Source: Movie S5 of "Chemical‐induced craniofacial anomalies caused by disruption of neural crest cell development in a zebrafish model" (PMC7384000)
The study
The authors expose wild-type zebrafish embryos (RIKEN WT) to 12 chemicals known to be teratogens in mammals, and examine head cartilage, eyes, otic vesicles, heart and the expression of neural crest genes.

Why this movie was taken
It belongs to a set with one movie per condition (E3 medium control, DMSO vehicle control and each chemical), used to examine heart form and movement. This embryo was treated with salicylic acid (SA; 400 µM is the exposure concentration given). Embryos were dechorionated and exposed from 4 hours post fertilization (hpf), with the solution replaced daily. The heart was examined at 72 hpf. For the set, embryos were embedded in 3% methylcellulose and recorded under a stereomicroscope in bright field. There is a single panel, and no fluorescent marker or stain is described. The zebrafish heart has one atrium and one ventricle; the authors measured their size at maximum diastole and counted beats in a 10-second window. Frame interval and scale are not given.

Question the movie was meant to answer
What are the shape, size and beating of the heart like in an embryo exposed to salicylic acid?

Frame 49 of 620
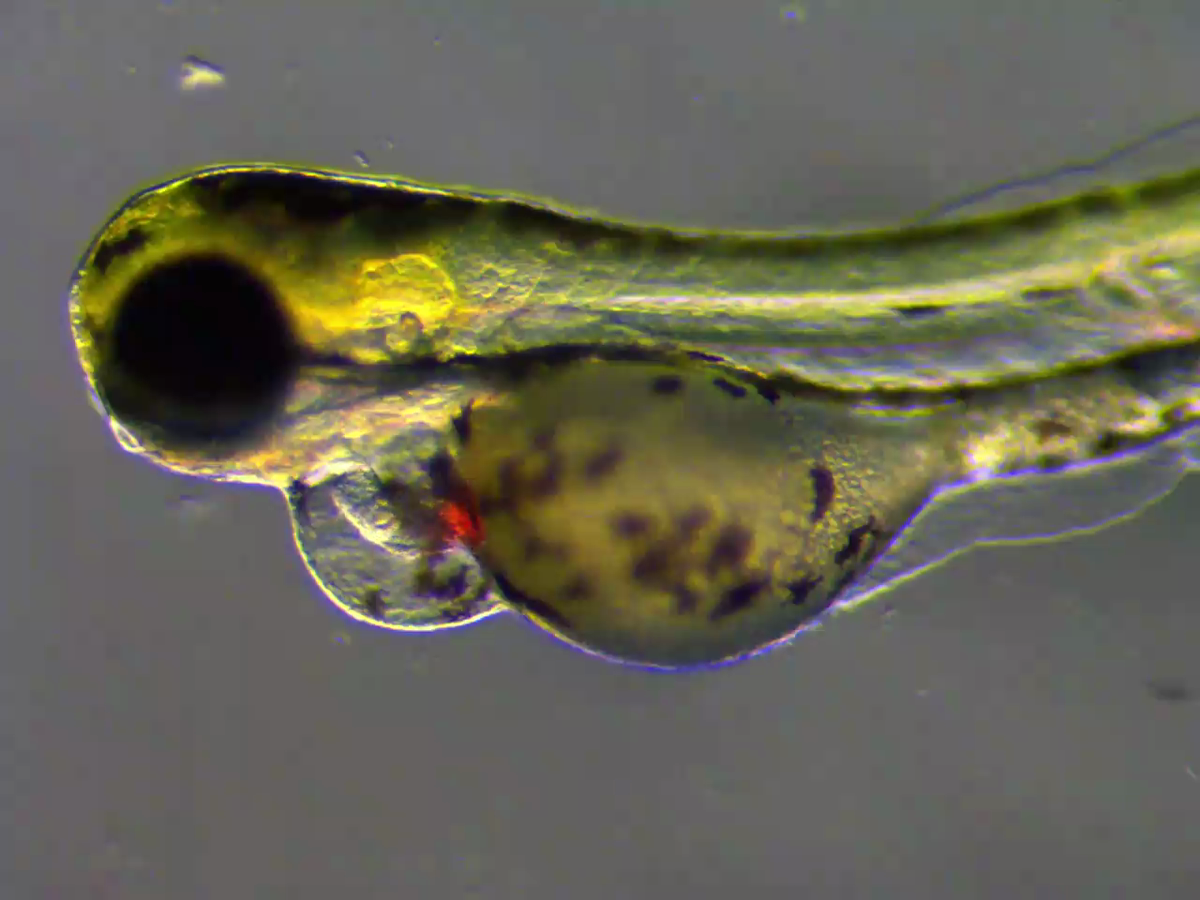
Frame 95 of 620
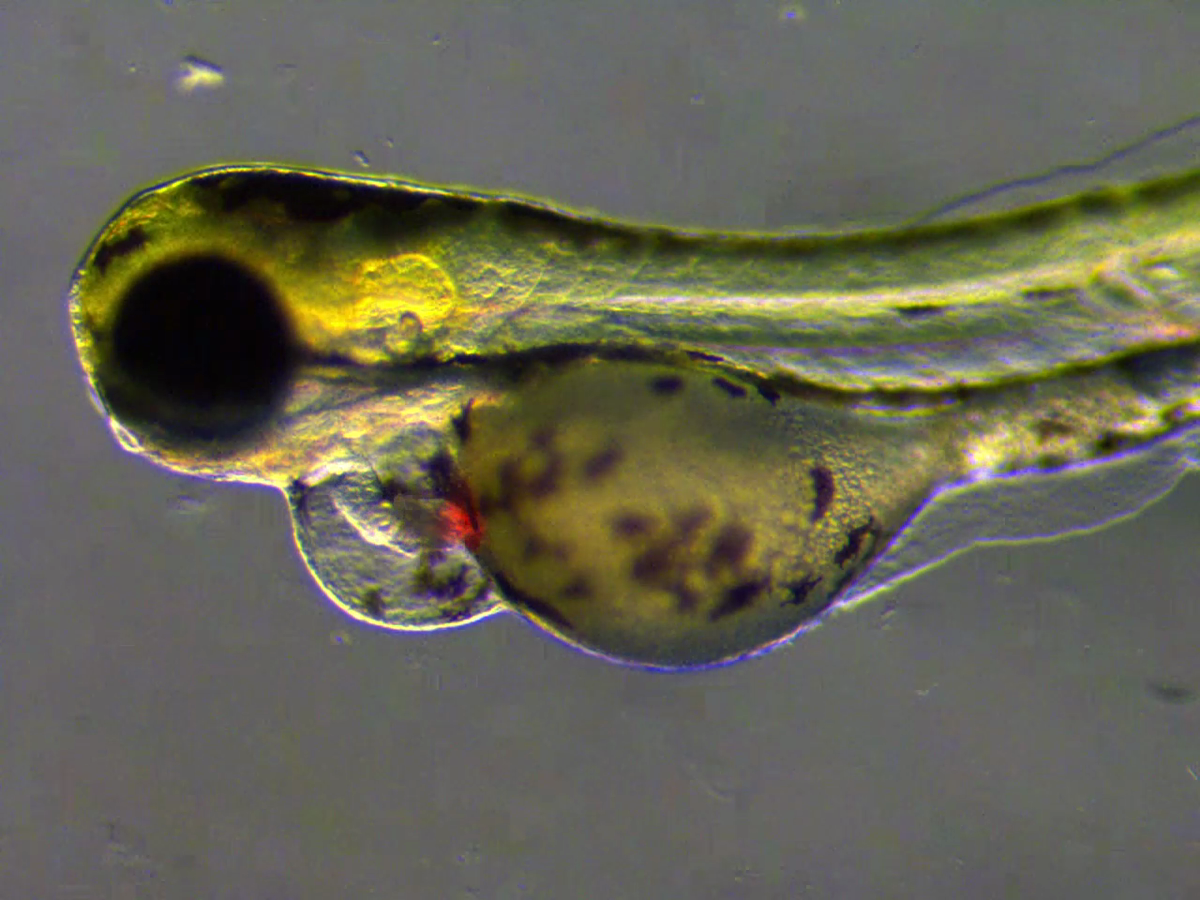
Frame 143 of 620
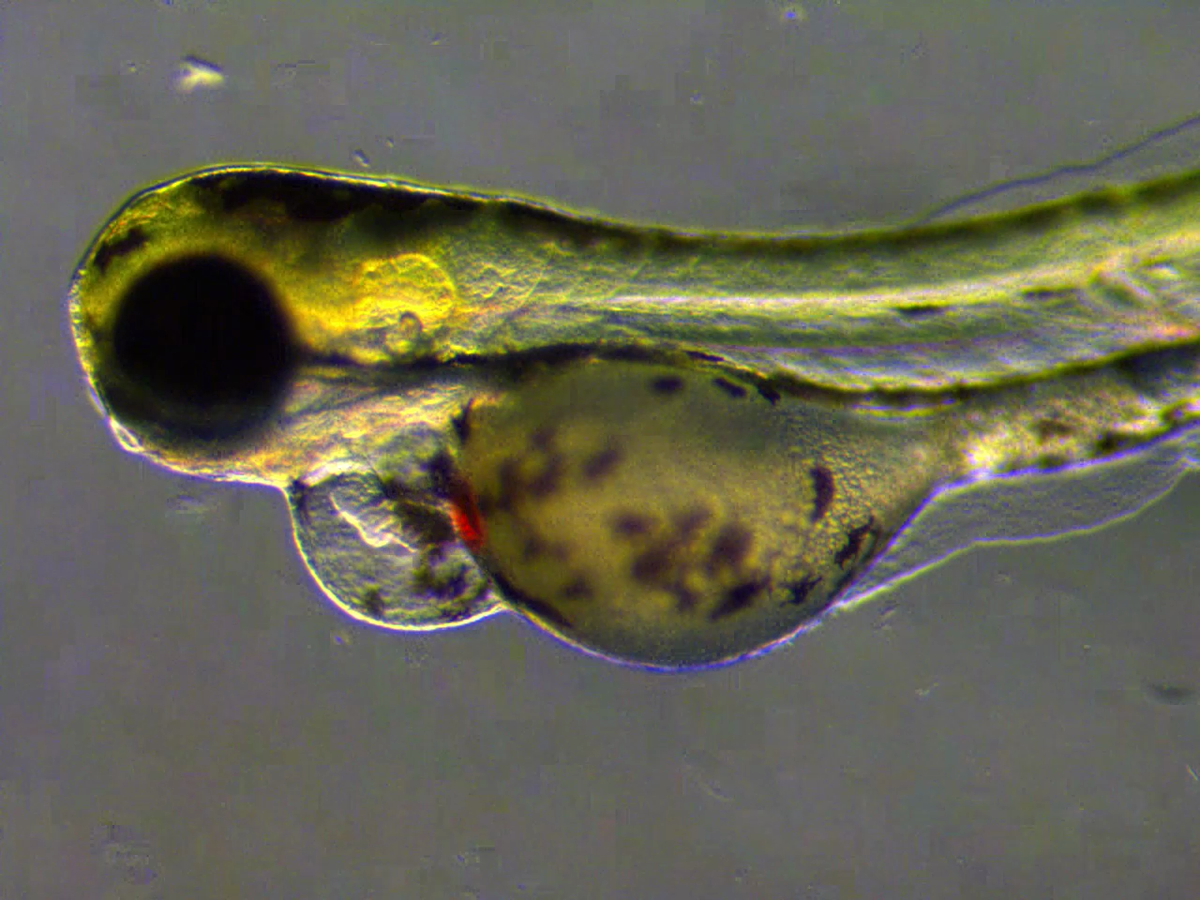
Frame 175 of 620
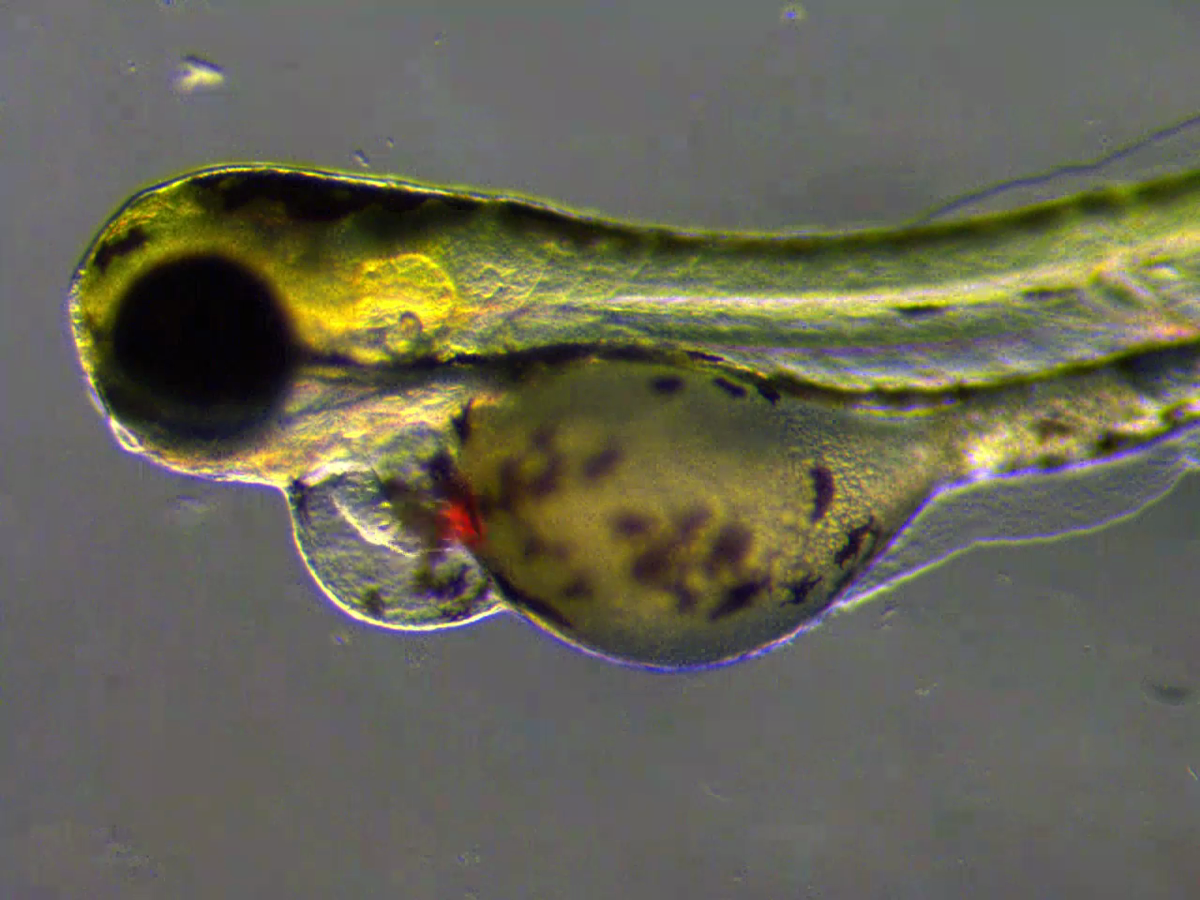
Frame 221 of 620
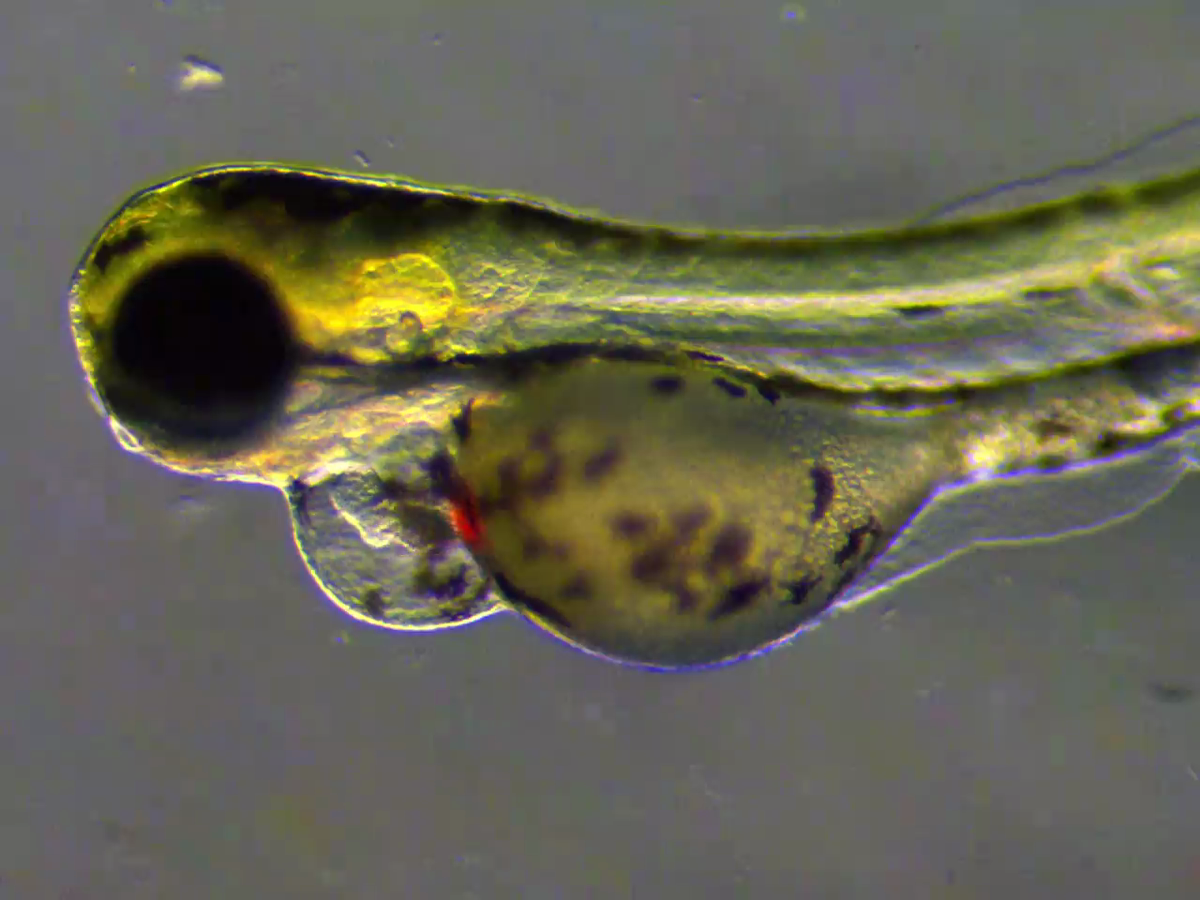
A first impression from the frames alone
Red cells leave the atrium on every beat but never distinctly appear in the ventricle. Seen: the haemoglobin-rich pool at the venous inflow clears at each atrial contraction, and the ventricle's outer wall bows outward at the same time (frames 143, 221, 385, 595). No haemoglobin signal distinctly enters the ventricle. The earlier notes record a red-cell pulse there in the E3 and DMSO controls. Known: blood should cross the canal when the atrium contracts. Inference: the outward bow could be filling with cell-poor plasma, a tug from the contracting atrium, or real filling hidden by the refractile wall. Rhythm and chamber order look intact, so the fault, if real, would lie in transport rather than pacing.

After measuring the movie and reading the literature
Heart beats but red blood cells stay behind
In one filmed zebrafish embryo treated with salicylic acid the heart beats regularly, but its red blood cells rock back and forth at the heart's entrance and are not seen reaching the ventricle or moving along the trunk vessels.

Two limits come first. There is one salicylic-acid embryo, so nothing here ties the fault to the drug. And the valproic acid movie, where the ventricular red pulse is also very weak (0.009), still shows trunk flow; a pale ventricle alone therefore does not prove failed transport.

The first reader saw red cells clear from the heart's inflow on every beat without appearing in the ventricle, and suspected transport rather than pacing. The clearing occurs on 22 of 22 detected beats, every 24-28 frames. Beat-locked redness in the ventricle is 0.003, against an off-beat level of 0.0012; the same measurement gives 0.060 in E3, 0.085 in DMSO and 0.057 with caffeine, and the DMSO pulse is plain to the eye.

The direction in which cells 'leave' needs correcting. Averaged over 45 cleared and 196 relaxed frames, the pool shifts 4.8 pixels back towards the yolk and its front edge retreats. The rear reddens as the front fades. I did not count direction beat by beat. About 15% of the pool's area and 16% of its summed redness go out of view at clearing, and this view cannot say where.

The strongest test is outside the heart, where a shiny ventricular wall hides nothing. Moving cells light up trunk vessels in 4 of 5 other movies; this embryo shows no vessel band, nor clearly does methotrexate. DMSO flow pasted into the movie becomes distinguishable at 20-30% strength, but the trunk here is in softer focus, so weaker flow could be missed.

The best reading is little or no red-cell circulation while the heart keeps beating, with cells rocking at the venous pole (about 0.75). Filling with cell-poor fluid and a leaky inlet are inferences; the bowing ventricle could equally be tugged. Weak contraction, oedema, valve faults, stuck cells and scarce cells are not separated. Counting labelled cells across the canal in groups of embryos is needed and cannot be done here.

In the passages read, the source paper reports enlarged hearts and slower beating for this treatment, not red-cell transport; Figure 8 shows a pale heart without comment. The nearest paper I opened, with the same dosing scheme, reports blood-flow defects for valproic acid, warfarin and methotrexate, while aspirin was imaged for form. Circulatory failure after chemical exposure is known (search opening). What is left as new is one salicylic-acid case and the rocking pool: a new case of a known kind.

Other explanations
1. Normal flow hidden by the refractile ventricular wall or orientation: about 0.08. For: VPA's weak ventricular pulse with trunk flow shows the heart view can mislead; softer SA focus. Against: no trunk band, with DMSO-like flow distinguishable at 20-30% strength.
2. Reduced but substantial circulation, below the 20-30% detection floor: about 0.15 (slight residual flow is counted within the main explanation). For: 15-16% of the pool leaves view each beat; SA ventricle at 2.5 times off-beat. Against: no distinct forward red pulse.
3. The pool is in a vein on the yolk and is pushed by the contracting atrium without entering it: not separable from slosh across the inflow (about 0.35 within the main explanation). For: pool abuts the yolk and an outlined dark oval appears in front of it. Against: red extends forwards in relaxation.
4. Ventricular bowing is a tug rather than filling: undecided.
5. Video artefact: under 0.05; 22 regular repeats, and similar near-duplicate fractions (5-7%) in the five movies checked.
6. Poor health or mounting of this embryo rather than SA: cannot be excluded with n = 1.

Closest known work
Nearest opened: PMC12448204 (passages). Same dosing scheme (from 4 hpf, daily renewal) and overlapping chemicals; reports blood-flow defects with gata1:mKate2 at 2 dpf in VPA, WA and MTX, and aspirin (60 µM) heart form. Left as new: a salicylic-acid embryo at 72 hpf with cells rocking at the venous pole; aspirin was not among the blood-flow movies listed.
PMC3986246 (opened): chip assay that scores blood circulation; the search words found no aspirin or salicylate passage.
Seen as search openings only, not opened: PMC6429282 (PCB126, pericardial oedema and circulatory failure); PMC5703520 (folate deficiency circulation defects); PMC7969590 (prkd2 mutants survive days without circulation); PMC10794345 (video subtraction of moving blood cells as an endpoint).
Eight searches showed no paper describing this in salicylic-acid-treated zebrafish embryos; the search covers titles and abstracts only.

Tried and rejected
Per-pixel redness in the ventricle was confounded by moving refractile walls, so mean colour over a box was used. Haemoglobin mass was not claimed because the pool's green channel is dark (about 36). Slow brightness steps were removed with a median filter. Total redness near the heart falls slightly at clearing but background steps are of similar size, so it cannot test conservation; pool edges and centroid were used, and they too show a 15-16% loss. A red spot near x 1100-1200 changes little (redness 94.7, temporal SD 4.4, one file frame in 20) and is not interpreted. The reading that cells visibly leave the atrium forwards was rejected. VPA and MTX were not pursued further.

